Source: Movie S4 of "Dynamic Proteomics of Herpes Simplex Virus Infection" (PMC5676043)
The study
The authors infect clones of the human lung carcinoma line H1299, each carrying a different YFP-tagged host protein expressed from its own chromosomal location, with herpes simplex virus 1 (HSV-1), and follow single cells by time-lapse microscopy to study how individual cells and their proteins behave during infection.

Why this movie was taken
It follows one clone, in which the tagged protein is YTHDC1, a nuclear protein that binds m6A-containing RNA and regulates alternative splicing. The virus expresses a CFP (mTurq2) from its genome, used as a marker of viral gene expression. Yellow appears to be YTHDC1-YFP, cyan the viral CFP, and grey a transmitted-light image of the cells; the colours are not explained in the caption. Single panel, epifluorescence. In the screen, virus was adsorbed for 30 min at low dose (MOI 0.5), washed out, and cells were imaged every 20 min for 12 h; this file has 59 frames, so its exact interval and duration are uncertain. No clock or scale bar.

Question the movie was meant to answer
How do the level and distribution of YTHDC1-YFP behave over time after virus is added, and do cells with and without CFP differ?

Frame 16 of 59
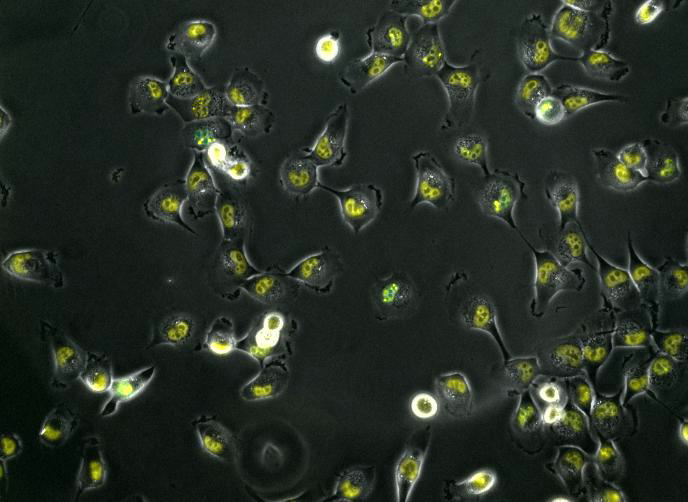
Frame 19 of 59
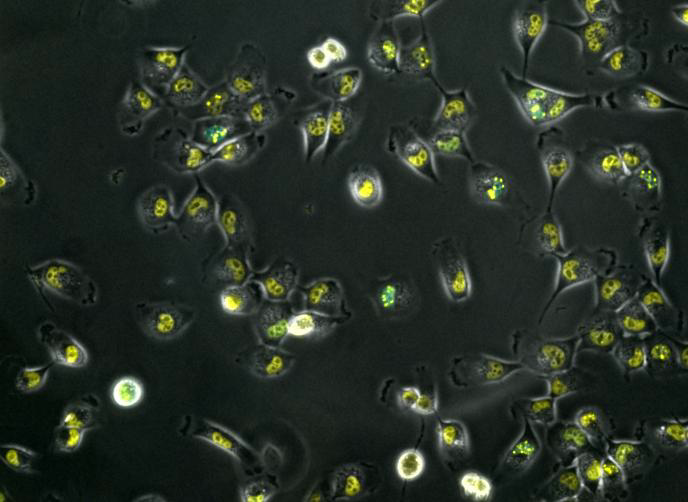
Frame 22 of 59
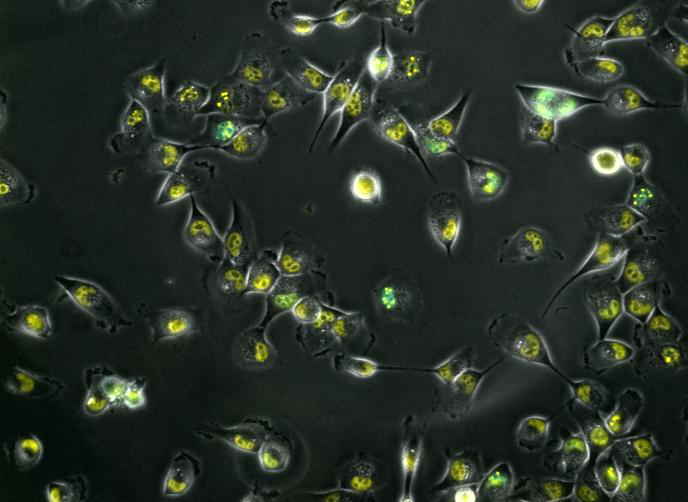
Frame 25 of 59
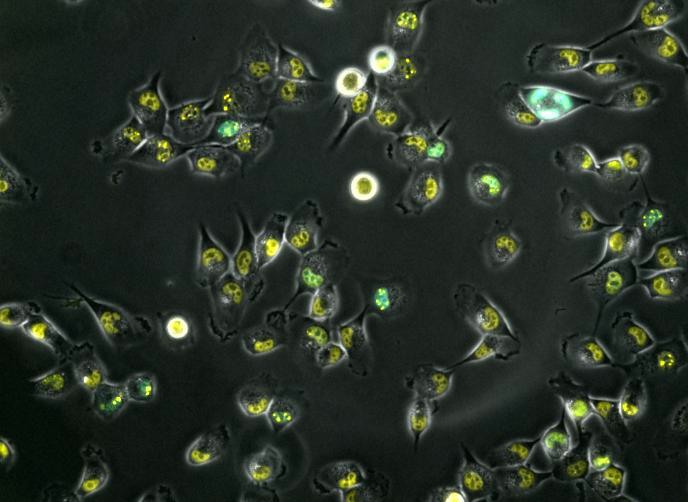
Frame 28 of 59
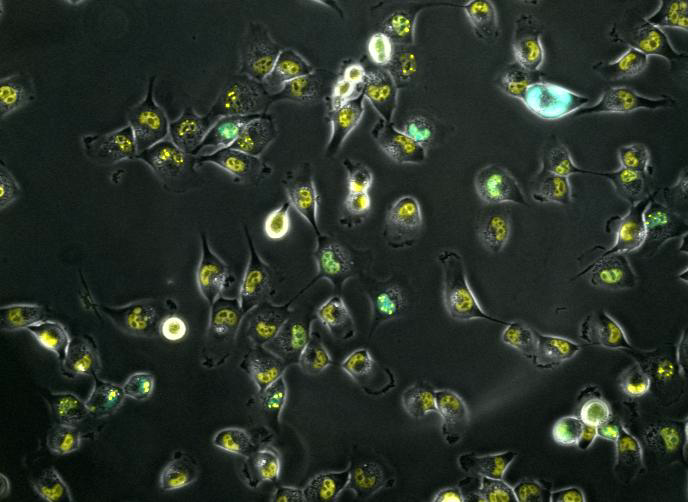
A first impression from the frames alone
YTHDC1 condenses before the viral reporter appears, by about eight frames in one cell and about forty in another. Frames: the upper-left cell has a few very bright foci over a dim nucleoplasm by frames 17-19, but CFP becomes visible around them only at about frames 56-59. The cell beside the syncytium forms foci near frame 29 and gains CFP near frame 39. The order recurs, and the delay differs several-fold. Inference: the host nucleus may respond to the genome or to immediate-early proteins before or without strong viral expression. Known: YTHDC1 (YT521-B) normally forms YT bodies linked to active transcription and can form m6A-dependent nuclear condensates. The foci could therefore be enlarged YT bodies or m6A condensates, and need not be collapsed speckles. The two long-focal cells could also have acquired a second, later infection.

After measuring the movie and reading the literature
Infected-type nuclear clumps can appear without viral reporter
In one of seven tracked cells the nuclear protein YTHDC1 clumped about 38 frames before the viral reporter was seen, but in four of the seven the reporter came first, so early clumping is an exception in this movie and not a rule.

The tests that would settle the cause, ICP0 imaged with YTHDC1, labelled genomes and a mock culture of equal length, cannot be run on these files. What follows is about order in time; mechanism is inference.

When HSV-1 infects these cells, the host RNA-binding protein YTHDC1 gathers into bright nuclear foci. The first reader proposed that this precedes the viral reporter and that the order recurs. Among seven checked cells with both events, foci came long before CFP in one, CFP came first in four, one was near-simultaneous and one ambiguous.

The long case is real. The upper-left cell was followed through all 59 frames. Foci appear at 17-18 and CFP at 54-56, across thresholds. CFP was at control level when foci formed. From frame 26 it lay about one control standard deviation higher, so very weak expression is not excluded.

The short case dissolves. In the cell beside the bright CFP-positive cell, foci are visible at 30-31, but CFP is above control at 33-34 and crosses threshold at 34-36. Frame 39 is only when cyan becomes obvious.

Focal CFP-negative nuclei rise from 0.7% of nucleus-frames early to 9.1% in frames 20-40, but these are a few nuclei measured repeatedly, and some are post-mitotic. Two other long focal cells show faint cyan. Clustering of focal nuclei appeared in only four of nine sampled frames.

In the SLTM movie, foci came first in 35 of 46 automatic tracks and CFP first in 10, with a median lead of 6.5 frames. The two proteins thus seem to differ in timing against the same reporter.

For the long case I favour ICP0 activity without detectable reporter, at about 50%. The paper shows that the foci need ICP0, reports focal cells lacking ICP8, and drives the reporter from a separate CMV promoter. Against this, CFP follows ICP4 on average and most YTHDC1 cells are CFP-first. The late CFP could be a second infection from the adjacent infected cell, and a response without viral expression remains possible.

The source paper anticipates much of this: its Fig 7A shows an SLTM cell with foci and no CFP at 3 h, then CFP by 9 h. Later work shows that ICP0 alone assembles TDP-43, and finds viral transcripts in reporter-negative cells. What remains new is one YTHDC1 cell with an unusually long gap, and the per-cell counts. It is a new case of a known kind, of modest interest.

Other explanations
1. Weak reporter or detection lag: CFP is made but too dim to see. For: fits B (0-6 frames at most) and the SLTM median of 6.5 frames; A's small excess from frame 26 and faint cyan in tracks 41 and 48. Against: A is at control level in frames 16-25 when foci form. Likelihood for B 75%; for A's whole delay 15%.
2. Two successive infections in A: the first stalled or reporter-defective, the second from the adjacent CFP-positive neighbour. For: that neighbour is CFP-positive from about frame 7 and stays adjacent. Against: nothing here separates it from late release of the first genome. About 50% for A's late CFP; it still needs a first cause for the foci.
3. Response without viral expression in the cell (incoming genome or tegument, neighbour signal, stress, imaging light). For: focal CFP-negative nuclei sat closer together than chance in 4 of 9 sampled frames (p = 0.004-0.031) and closer to CFP-positive cells in 3 of 9 (p = 0.029-0.041). Against: no clustering in the other 5 and 6 frames; tests are uncorrected and non-independent; ICP0-null infection shows no CV rise through 9 h (Fig 7F). No long mock. About 25%.
4. Post-mitotic or compact nuclei scored as foci. For: tracks 64, 83, 90. Explains part of the population rise, not A. About 90% for those three.
5. Enlarged YT bodies, speckles or m6A condensates: identity untestable here; Fig 7G shows only no overlap with ICP4 or ICP8. Not ranked.
6. Leakage, compression or focus. Yellow leak into CFP is 0.025 per unit; foci persist over 40 frames. Below 3%.

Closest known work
Nearest: PMC5676043 (source, opened). Same cells, foci, ICP0 dependence, foci in ICP8-negative cells, and Fig 7A foci before CFP for SLTM. Left as new: one YTHDC1 cell with about 38 frames between foci and CFP, and the per-cell order counts (YTHDC1 mostly CFP-first; SLTM mostly foci-first).
PMC13710640 (opened, passages): ICP0 is necessary and sufficient for nuclear TDP-43 assemblies, only slightly reduced without ICP4. Differs: other protein, fixed cells.
PMC6570482 (opened, passages): same group, live ICP4-YFP and single-cell RNA; most reporter-negative cells contain viral transcripts; later ICP4 onset peaks at 8 and 11 h read as secondary infection. Differs: no host foci.
PMC8531360 (opened, passages): HSV-1 redistributes speckle and paraspeckle components; no YTHDC1 in passages returned.
PMC13757682 (opened, passages): review; no YTHDC1 in passages returned.
PMC2885028, PMC4922595 (abstract openings only): viral promoter activity in latently infected neurones.

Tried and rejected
Rejected: foci-before-CFP as a recurring order in YTHDC1 (4 of 7 CFP-first, 1 near-simultaneous, 1 ambiguous); the 8-10-frame delay in B.
Not used: a check outcome classes, whose loose CFP threshold lets in noise and bright neighbours (track 57). Tracks 41 and 48 were also classed CFP there; faint cyan in their strips means I do not count them as CFP-negative.
Not claimed: YTHDC1 reversion (tracks 64, 83, 90 are compact post-mitotic nuclei); spatial clustering (absent in most sampled frames). SUMO2 gave no independent evidence of ICP0 activity in CFP-negative cells; it was viewed, not measured.
Frame interval is not given for this file; 20 min is plausible from Methods but unproven, so delays stay in frames.

